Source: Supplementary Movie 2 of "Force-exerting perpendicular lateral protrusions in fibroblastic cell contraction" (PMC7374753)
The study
The authors make suspended polystyrene nanofibres, coated with fibronectin, as a model of aligned extracellular matrix. They film living cells on them to study how cells behave towards neighbouring fibres. Fibres can bend, so their deflection can be used to estimate force.

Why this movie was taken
Most of the work uses a single layer of parallel fibres. Here two layers of aligned fibres are stacked, about 6 µm apart in the example shown in the paper, with a cell attached to the bottom layer. The two panels are synchronised time-lapse views: left, "Bottom cell-plane fiber layer"; right, "Top fiber layer". Phase-contrast type images with no fluorescent marker; thin lines are fibres. The cell type is not stated for this movie (human mesenchymal stem cells are the main cells in the methods). No drug treatment is mentioned. The printed clock, labelled min:s, runs from 00:30 to 42:00. Scale bar 20 µm. Black and white arrows are added by the authors.

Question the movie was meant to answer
Does a cell on the bottom layer interact with fibres in the layer above, and does either layer change over time?

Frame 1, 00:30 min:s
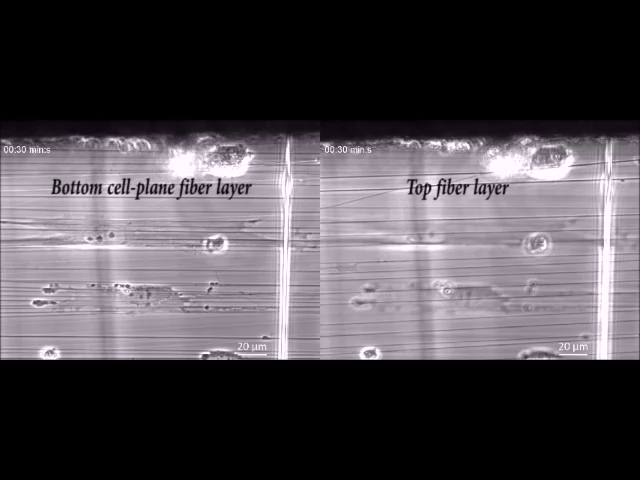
The cell here lives on a stripped-down fibrous matrix: parallel, fibronectin-coated nanofibres in two stacked layers about 6 µm apart, with open space between them. On such coatings, cells generally grip fibronectin through integrins, couple those adhesions to actin, and pull with myosin II. A fibre suspended at both ends bends when pulled sideways, so it reports that force. The experiment asks whether a cell anchored below can cross the gap, probably with actin-driven protrusions, attach to fibres above and load them.

At 00:30 the central cell is already spread and elongated along the bottom fibres, its flat body spanning the space between neighbouring strands. Its edges are sharp in the bottom plane and blurred in the top one, which places most of the cell on the lower layer. A small ring-shaped structure at one end of the body looks crisp in the top plane, so something there sits higher; it could be a bleb, a vesicle or the base of an upward extension, and phase contrast alone cannot say which. Nearby rounded cells seem less spread. The top fibres over the cell run nearly straight, with no obvious local kink, so there is no clear sign yet of pulling across the gap.

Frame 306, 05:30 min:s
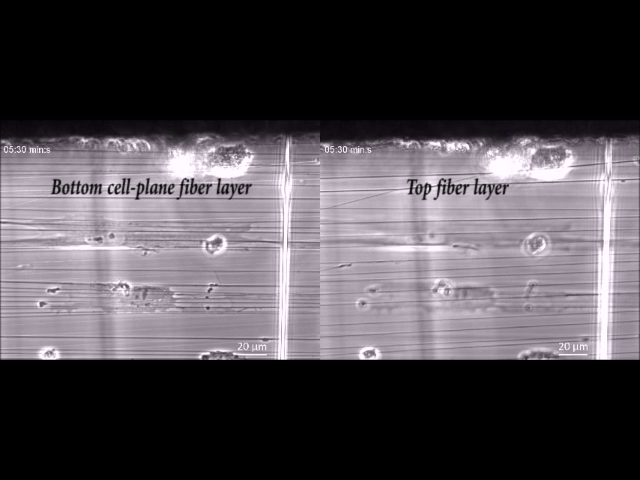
The elongated cell beside the central one is now sending a ruffle along its edge, a thin sheet probably pushed out by Arp2/3-branched actin. By about 01:00 a faint fan leaves its edge next to the rounded body. By 03:00 this is a dark, folded, branching protrusion, and by 05:30 it has travelled some 27 µm along the fibre axis, away from the rounded body and toward the cell's own nucleus. A steady shift of about 6 µm/min suggests actin assembly passing along the edge as a wave, or flow of the protrusion itself, rather than migration of the whole cell.

The ruffle is blurred in the top plane at first but shows crisp dark lines there by 05:30, so part of it has probably risen toward the upper fibres; no top fibre bends, so attachment is unproven. On the top fibres between the two cells, a flat patch condenses into compact dark bodies, perhaps the retracting tip of a cell outside the field.

The central cell is reshaping too. A thin sheet extends some 20 µm beyond its body along the bottom fibres, while the opposite margin draws back between strands, as if the cell were shifting its spread area toward one end.

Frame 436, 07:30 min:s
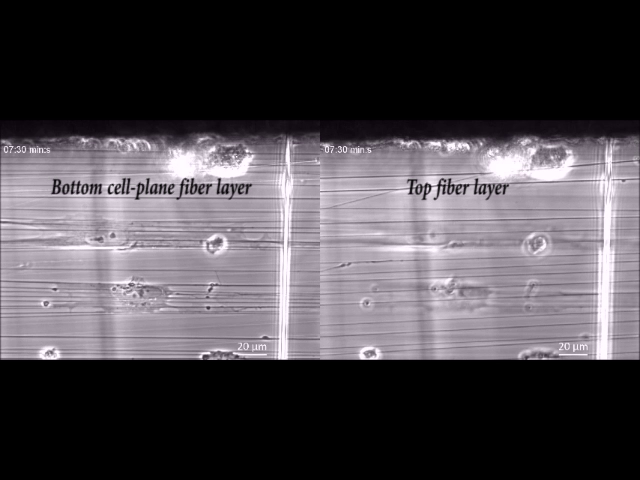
The central cell now sprouts slender projections from a ruffling edge, feeling the space beside its outer fibre. Around 06:00 the ruffle throws out short spikes. By 06:30 several fingers about 5 µm long stand off the edge, where the authors mark a "Twine". They fold low by 07:00, then re-form farther along by 07:30. The active zone shifts roughly 10 µm along the cell in two minutes while the body stays put, so protrusion is probably relayed along the edge by local actin assembly and disassembly, with twines sprouting from the moving ruffle.

Most fingers are sharper in the bottom plane and no fibre bends, which suggests searching without a stable adhesion. Two hints point upward, however: the first spike at 06:00 is also distinct in the top plane, and by 07:00 short dark folds over the body sharpen there.

The other cell's ruffle keeps moving the same way, its leading part gaining several more micrometres toward the nucleus while its trailing part fades. It therefore behaves as a travelling front rather than a probe that draws back.

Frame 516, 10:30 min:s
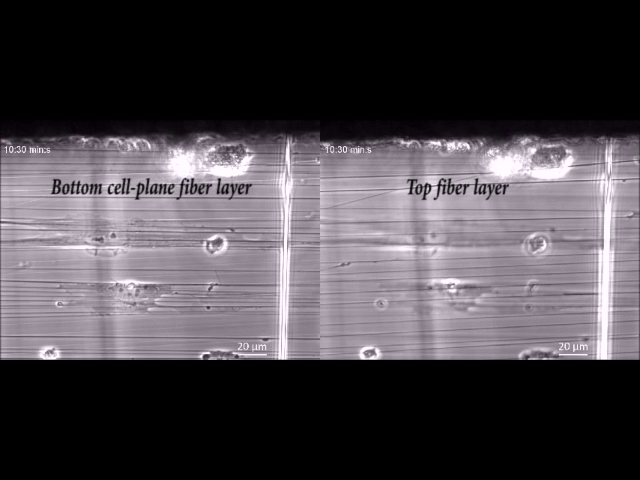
The central cell is now reaching out of its own plane. When the clock resumes at 09:30, after a two-minute gap in the images, the fingers of 07:30 have given way to a dark, forked projection that is crisp in the top plane. At 10:00, where the authors mark "Twine engagement with top layer", a thin tip a few micrometres long points at a neighbouring top fibre and nearly meets it; by 10:30 it is less distinct beside a bright, compact ruffle. This fits an actin-rich protrusion touching the upper layer, perhaps forming new integrin adhesions. No top fibre clearly bends yet, so contact is better supported than pulling.

The thin sheet on the bottom fibres already reaches some 35 µm beyond the dense body; its edge holds or draws in slightly rather than advancing. The opposite margin keeps withdrawing between strands, by about 10 µm since 07:30. A small particle near the sheet moves about 10 µm toward the cell, possibly carried by rearward actin flow. Both shifts fit a cell gathering itself inward.

The neighbour's ruffle now lies beside its nucleus, where a steady 6 µm/min from its last position would put it, so it is probably the same travelling front.

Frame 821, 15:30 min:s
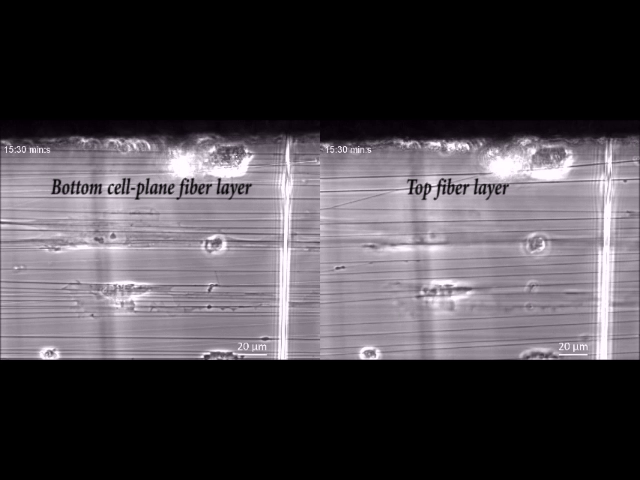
The central cell now loads the upper layer, so the contact suspected at 10:30 becomes likely adhesion. From 10:30–11:00, where the authors mark "Fiber contraction", a top fibre beside the cell is drawn toward its body; by 12:00 it shows as a dark line against the cell edge. It is displaced by about 2–3 µm near the cell and less farther away, mostly by 12:30, and it stays there through 15:30. Holding the fibre needs a linkage that resists its elastic recoil, probably integrin adhesions coupled to actin and pulled by myosin II.

Meanwhile the body gathers into a compact, bright lens that is crisper in the top plane. That suggests contraction and thickening, perhaps with the cell lifting toward its new hold. The far margin withdraws about 10 µm between strands, and the outermost bottom fibre there eases 1–2 µm outward, as expected when a hold is released. The particle moves about 10 µm inward until it reaches the ruffling end near 14:00.

The neighbour's ruffle passes its nucleus and runs on for some 30 µm toward the far tip at about 7 µm/min, with no clear bending of a top fibre.

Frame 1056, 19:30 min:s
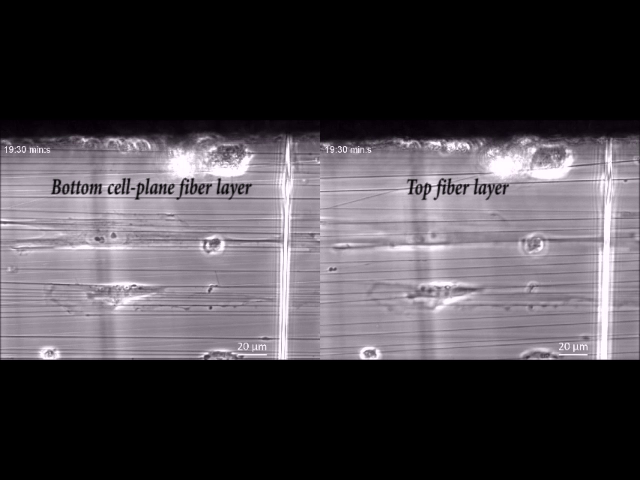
The central cell is now using the upper layer as a track as well as a handhold. From 15:30 to 17:30 a dark process, crisp in the top plane, grows from one end of its body in line with a top fibre, lengthening by about 15 µm at 7–8 µm/min. That speed suits actin-driven protrusion stabilised by adhesions along the fibre. It then shortens and fades. Over the same interval a broad, thin lamella pushes some 15–20 µm along several bottom fibres beyond the same end, at about 4 µm/min, with a clear outline from 18:00.

The opposite flank loses its ruffles and draws into a smooth, bright, tapered edge, as expected of a membrane stretched between anchored points under contractile tension. The cell is probably polarising toward the lamella, although the body barely moves. The captured top fibre neither bends further nor recoils, so the load on it is being held.

The neighbour's ruffle runs another 20 µm or so toward its tip, crisp in the top plane, while one on its far edge travels the opposite way. Its two edges therefore carry protrusion in opposite directions, as a front circulating round the cell would.

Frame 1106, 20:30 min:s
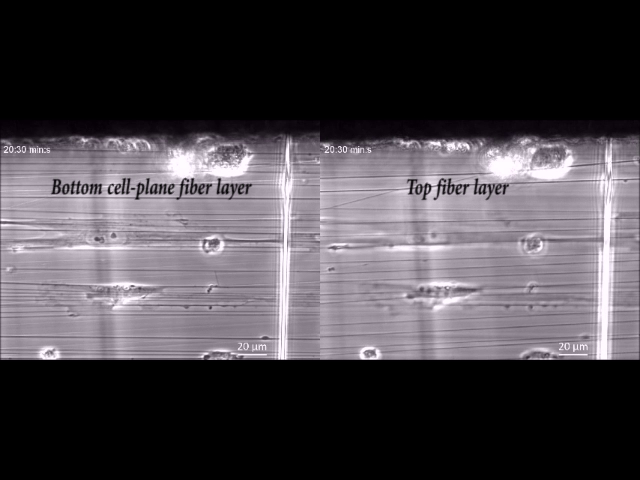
The central cell keeps extending its lamella along the fibres while its body stays put, so this is protrusion ahead of any translocation. The far part of the front advances roughly 6 µm in one minute, probably through Arp2/3-driven actin assembly, but the part nearer the stretched flank barely moves. The smooth contour of 19:30 thereby becomes stepped from fibre to fibre, as if the membrane advances or is held locally where it meets each strand. By 20:30 a short, dark fold sits on one of the lower fibres where the front has lagged, probably a small ruffle lifting where adhesion is poor. The rest of the margin grows faint, which fits a thinner, flatter sheet, and it is also weaker in the top plane.

The body and its tapered flank hold their shape, and no top fibre visibly shifts, so tension appears steady.

The neighbour's far-edge ruffle darkens, then moves about 10 µm outward, while its opposite tip keeps ruffling.

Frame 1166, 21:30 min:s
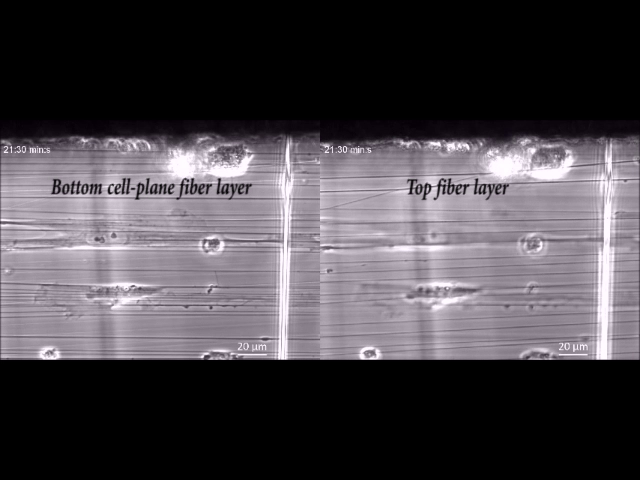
The central cell's leading edge now ruffles as it spreads, suggesting that actin assembly is outpacing adhesion at the margin. The front was faint at 20:30, but by 21:00 a dark fold crosses several bottom fibres, and by 21:30 it has become a curved, uneven line roughly 3 µm farther out. The lagging fold is largest at 21:00, then weakens. Ruffling therefore occurs in the advancing part too, which weakens my earlier guess that it marks only where the front lags. The front fold looks blurred in the top plane, so it probably has not engaged an upper fibre. The body and tapered flank hold still and the captured top fibre does not shift, so this remains spreading without clear new loading.

The neighbour's tip ruffle opens into a fork at 21:00 and by 21:30 lies at the edge of the field, still dark in the top plane. It is therefore leaving the view at the far end of its run along the cell, and there is no sign that it folds back. Its far-edge ruffle meanwhile thins into a faint arc, as if flattening into a lamella.

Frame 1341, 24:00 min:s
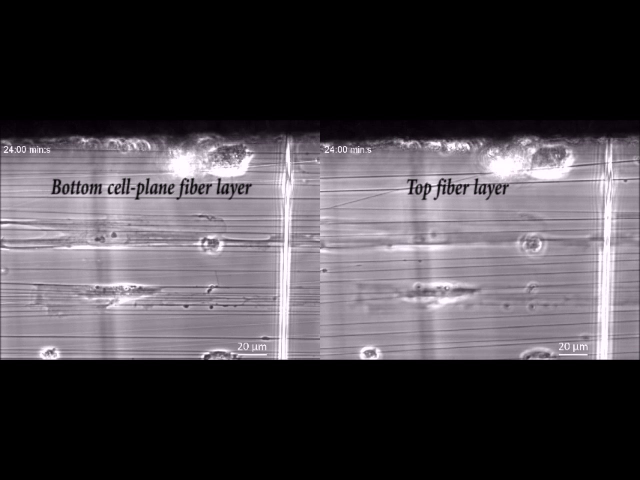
The neighbour is now the main spreader, pushing a broad lamella along the bottom fibres past the rounded cell. The arc noted at 21:30 was indeed a flattening front: from 22:30 to 24:00 it advances about 8 µm as a smooth convex margin spanning several strands. That fits branched-actin assembly with adhesion keeping pace. By 23:30 a dark fold appears on its outer part and is stronger at 24:00, so some membrane is probably lifting there. This front stays weak in the top plane, which argues against engagement above.

The central cell's front slows to a creep of 1–2 µm/min, with its outer, lagging part catching up on the inner part. At 22:30 a thin spike about 5 µm long stands briefly off the outermost fibre, probably another twine that finds nothing to hold. The fold then steepens by 24:00, and a dark patch at this front becomes more distinct in the top plane from about 23:00, so it may be rising. The bright flank narrows and dims slightly, perhaps as the body flattens.

The captured top fibre stays put. Another top fibre, between the two cells, begins to ease toward the neighbour as the dark bodies riding near it move out of view; a cell outside the field may be moving it.

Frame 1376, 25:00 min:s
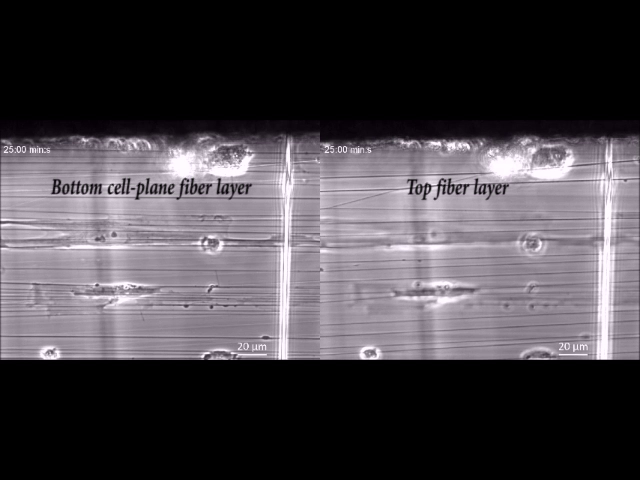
The neighbour's lamella is still spreading beyond the rounded cell, but its margin now alternates between advancing and folding. By 24:30 its convex edge has moved about 3 µm outward along the bottom fibres while the dark fold on its outer part shortens. By 25:00 the edge has nearly stopped, and two separate small folds sit on that outer part, one close to the front. Branched actin probably keeps assembling in local patches, and membrane that has not adhered between strands lifts. The folds stay weak in the top plane, so they have probably not reached it.

In the central cell, the dark, thick end of the body lengthens by several micrometres toward its lamella and is distinct in the top plane too. Cytoplasm may be moving in behind the front, or a process may be regrowing near the upper fibres; these views cannot separate the two. The front itself gains little. Beside the bright flank, a slender projection about 5–6 µm long appears at 24:30 across the outermost bottom fibres and is still there at 25:00. It is a twine-like probe from the trailing side and is sharp only in the bottom plane. The fibres do not bend toward it, so it has not clearly taken load.

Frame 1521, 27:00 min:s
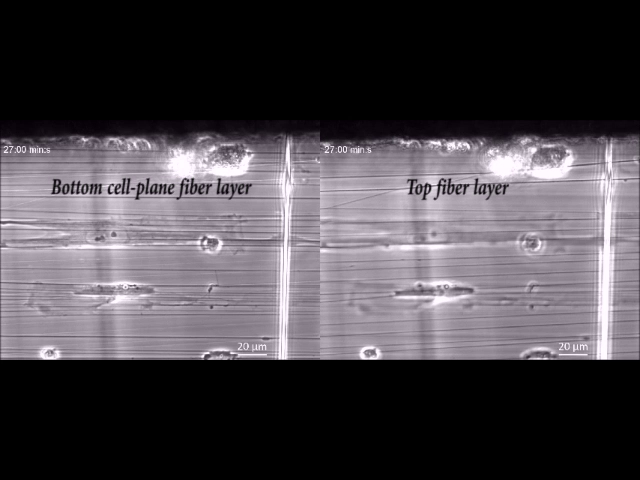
The neighbour is spreading again past the rounded cell, and its front now reaches strands on both sides of that cell. After the near-stall at 25:00, the outer margin gains roughly 7–9 µm, while its folds join into a dark ruffle by 26:30, then break up and fade by 27:00. Protrusion and lifting probably alternate as branched actin outruns adhesion, so ruffling is not simply a sign of slowing. A second ruffle appears faintly at 26:00 and is clearer by 27:00. Folds also show weakly in the top plane, so some may be rising, but contact is unproven.

The central cell's fold breaks up as its front creeps on, by about 5 µm on the outer fibres and less on the inner ones. The opposite dark end of its body draws back about 4 µm in both planes, so the cell gains at one end and contracts modestly at the other. The slender projection seen at 25:00 is gone by 26:00. Beyond the retracting end, a thin sheet becomes clearly outlined along bottom fibres as fibre-borne dark beads flatten or disappear, perhaps swept up or covered.

The captured top fibre does not recoil. A different top fibre, between the two cells, has now moved about 2 µm toward the neighbour since 20:30. Neither visible cell obviously holds it, so a cell outside the field may be pulling or releasing it.

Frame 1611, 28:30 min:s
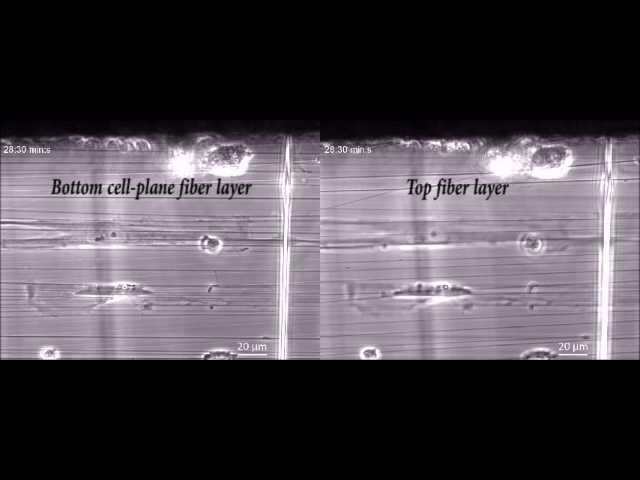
The central cell keeps its lamella advancing and sends a new probe into the upper layer. The front, broken up at 27:00, gathers by 28:00 into one steep, dark ruffle about 10 µm long crossing several bottom fibres, and it moves outward by 2–4 µm in 90 seconds. A blurred counterpart shows in the top plane, so membrane may be lifting. From 28:00 a fine, dark, spiky process appears just beyond the dark end of the body, crisp in the top plane and lying where two top fibres run close together. By 28:30 it reaches about 8 µm past the end, probably a renewed actin-driven search for the upper fibres.

On the thin sheet beside the bright flank, a second ruffle, faint at 27:00, is spiky at 27:30, then compact and rounded by 28:00 and stays in place. That fits a local burst of branched actin that folds back on itself rather than finding a fibre. The retracting end of the body draws in another 2–3 µm, consistent with modest contraction.

The neighbour's outer fold fades as its second ruffle becomes a short, dark line along a bottom fibre. No top fibre clearly moves, so the new process is touching or searching rather than pulling.

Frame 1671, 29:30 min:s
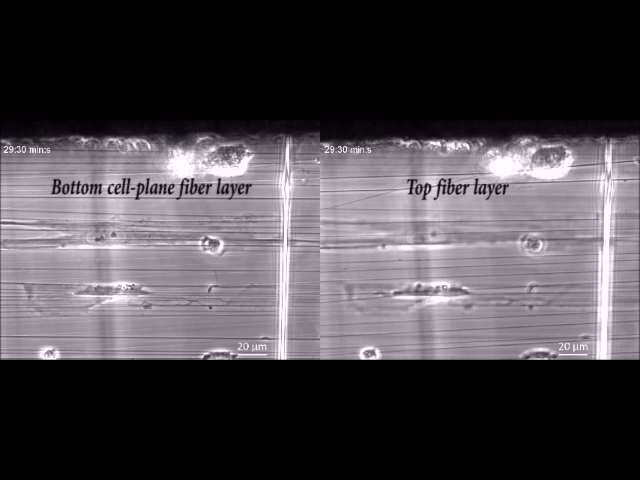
The central cell's new process explores the upper layer. By 29:00 it lies along the upper of the two top fibres that converge beside the body, and by 29:30 it has thinned and extended to about 10 µm past the body's dark end. It is crisp in the top plane and nearly absent from the bottom one, which fits actin assembly guided by that fibre. The fibre does not bend, so there is no sign of new loading. Below it, the steep lamella ruffle becomes more wedge-shaped while the front still gains 2–3 µm. On the cell's other side the thin sheet shows a clearer, wavy margin along the bottom fibres, suggesting slow local spreading.

The neighbour has lost the short protrusion it, or possibly the rounded cell, had laid along a bottom fibre. The dark line about 12 µm long at 28:30 is gone by 29:00, leaving only a small spike close to the rounded cell. By 29:30 a thin, smooth rim hugs that side of the rounded cell instead. Loss this quick fits release and recoil of a poorly anchored fold, though it could simply have flattened. The rim may be membrane wrapping the rounded cell, or a small bleb from it. Farther out, the neighbour's lamella folds briefly at 29:00, then softens to a faint oblique line with little change in the front, so the sheet probably settles back onto the strands.

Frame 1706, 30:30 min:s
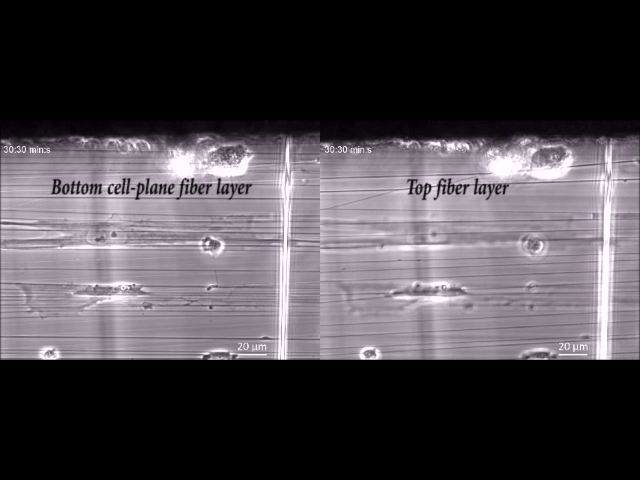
The central cell's first upper probe does not last. The fine process of 29:30 becomes a thin strand looping between the two converging top fibres at 30:00, and by 30:30 only a short stub remains, so its grip was probably weak. The lamella below keeps advancing by about 3 µm on the inner fibres. Its steep wedge opens into a longer, oblique fold crossing more bottom fibres by 30:30, with a clearer textured sheet behind it and a short spike over the outermost fibre. Branched actin is probably widening the active edge. The fold has a blurred counterpart in the top plane, so some membrane may be raised, but engagement there is unproven.

At the cell's opposite end, the thin sheet's margin fades and is partly lost as its small fold flattens along a fibre. A dark bead hanging from a fine strand there swings towards its fibre by 30:30, possibly pulled or pushed by the moving membrane.

The neighbour's outer lamella gains a little, with a new dark fold behind the front. The rim beside the rounded cell is gone by 30:00, so it was more likely a transient bleb or ruffle than lasting wrapping. Beside the support strand a small, sharp tip shows in the top plane at 30:30. Because a sheet already lies beyond the strand between the same two top fibres, this tip probably belongs to another cell, coming in on the upper layer. No top fibre clearly moves.

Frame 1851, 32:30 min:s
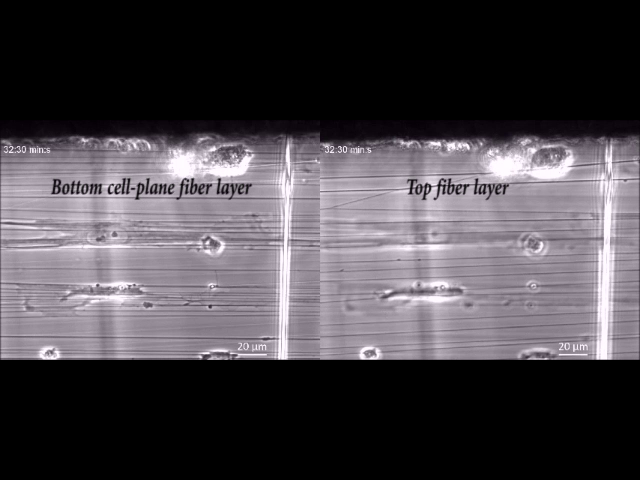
The central cell is again extending a process in the plane of the upper fibres. Its dark end grows about 6–7 µm toward the lamella, mostly by 31:30, then holds that length as a tapered tip with a bright edge below, much crisper in the top plane than in the bottom. This favours regrowth near the upper layer as the explanation for its lengthening at 25:00, probably by actin assembly with some adhesion to a top fibre. The body barely moves and no top fibre clearly bends further, so the process need not be adding pull.

Meanwhile the same cell's lower lamella stops advancing after its long creep since 15:30: the oblique fold of 30:30 shortens to a small hook on the lower strands as the sheet behind fades. Its rear edge is also sliding forward along the outer fibres, so the lamella is narrowing from behind.

In the neighbour, a curved fold at the outer margin darkens, then shifts about 4–5 µm outward and breaks into an irregular line by 32:30, consistent with travelling ruffles on the lamella. The compact, bright-edged tip seen beside the support strand at 31:00 and gone by 31:30 is more likely the incoming cell's: it lies in the top plane at the edge of the sheet reaching across the strand, ahead of the neighbour's own front.

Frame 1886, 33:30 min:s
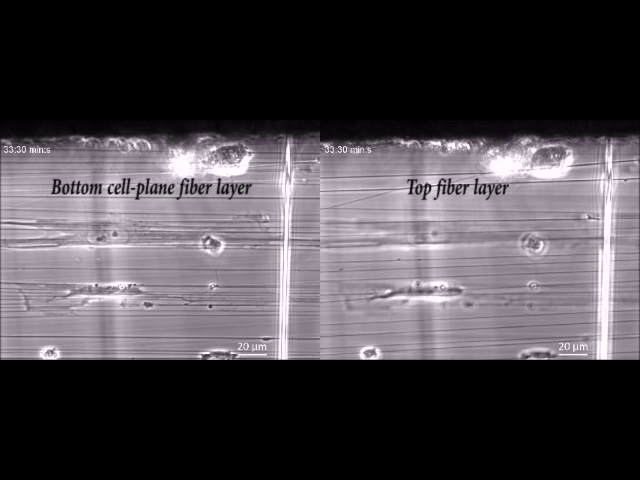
Two cells now come face to face in projection near the support strand, the neighbour's lamella on the bottom fibres and the incoming sheet on two top fibres. The neighbour's folds change little at 33:00, but by 33:30 a compact, bright-edged tip stands where the two fronts meet and is also distinct in the top plane, beside a top fibre. It could be the neighbour's membrane rising, the incoming cell's leading edge, or both pressed together; phase contrast cannot assign it. The nearby top fibre does not clearly bend, so neither cell is visibly pulling there.

The central cell's process near the upper fibres lengthens by about 5 µm, mostly by 33:00, and becomes thinner and more tapered. That fits continued growth along a top fibre while the body stays put. Its lower lamella shows a more prominent curved fold: the small hook of 32:30 opens to cross more bottom strands, though the front itself does not move outward, so this is ruffling more than renewed spreading. At the opposite end, the thin sheet again shows a wavy margin, suggesting renewed local ruffling.

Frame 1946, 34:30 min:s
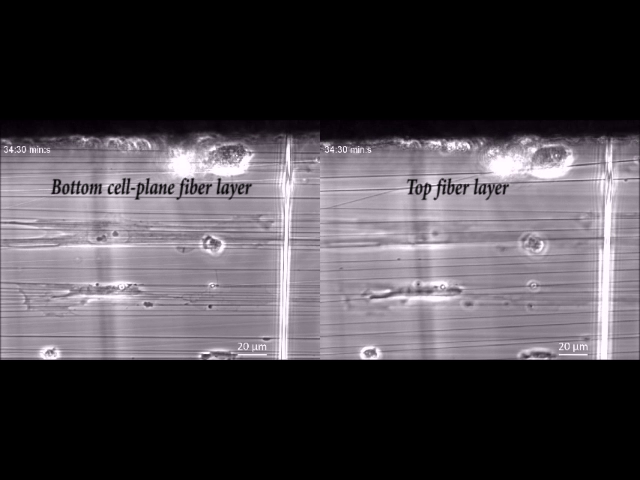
The central cell has stopped lengthening its process near the upper fibres and is now building up its tip. By 34:00 the fine taper becomes a thick, dark, blunt end on the line of a top fibre, at nearly the same position. By 34:30 a small, dark ruffle stands a few micrometres beyond and beside it, so the tip looks forked. This fits growth pausing at an adhesive site, then a new burst of branched actin. The top fibre does not bend further, so new pulling is not evident. Below, the lamella keeps its curved fold with little advance, while the wavy margin at the cell's opposite end fades again.

Where the neighbour meets the sheet coming in on the upper fibres, the bright-edged tip reshapes at 34:00, then loses its bright edge and much of its sharpness by 34:30. The fold between the two cells was therefore brief, whichever cell made it. The incoming sheet stays, its edge now a few micrometres nearer the neighbour.

A new dark lobe emerges beside the rounded cell from 34:00, where the neighbour's first long ruffle began. It is probably another ruffle, though which cell made it is unclear from this interval alone.

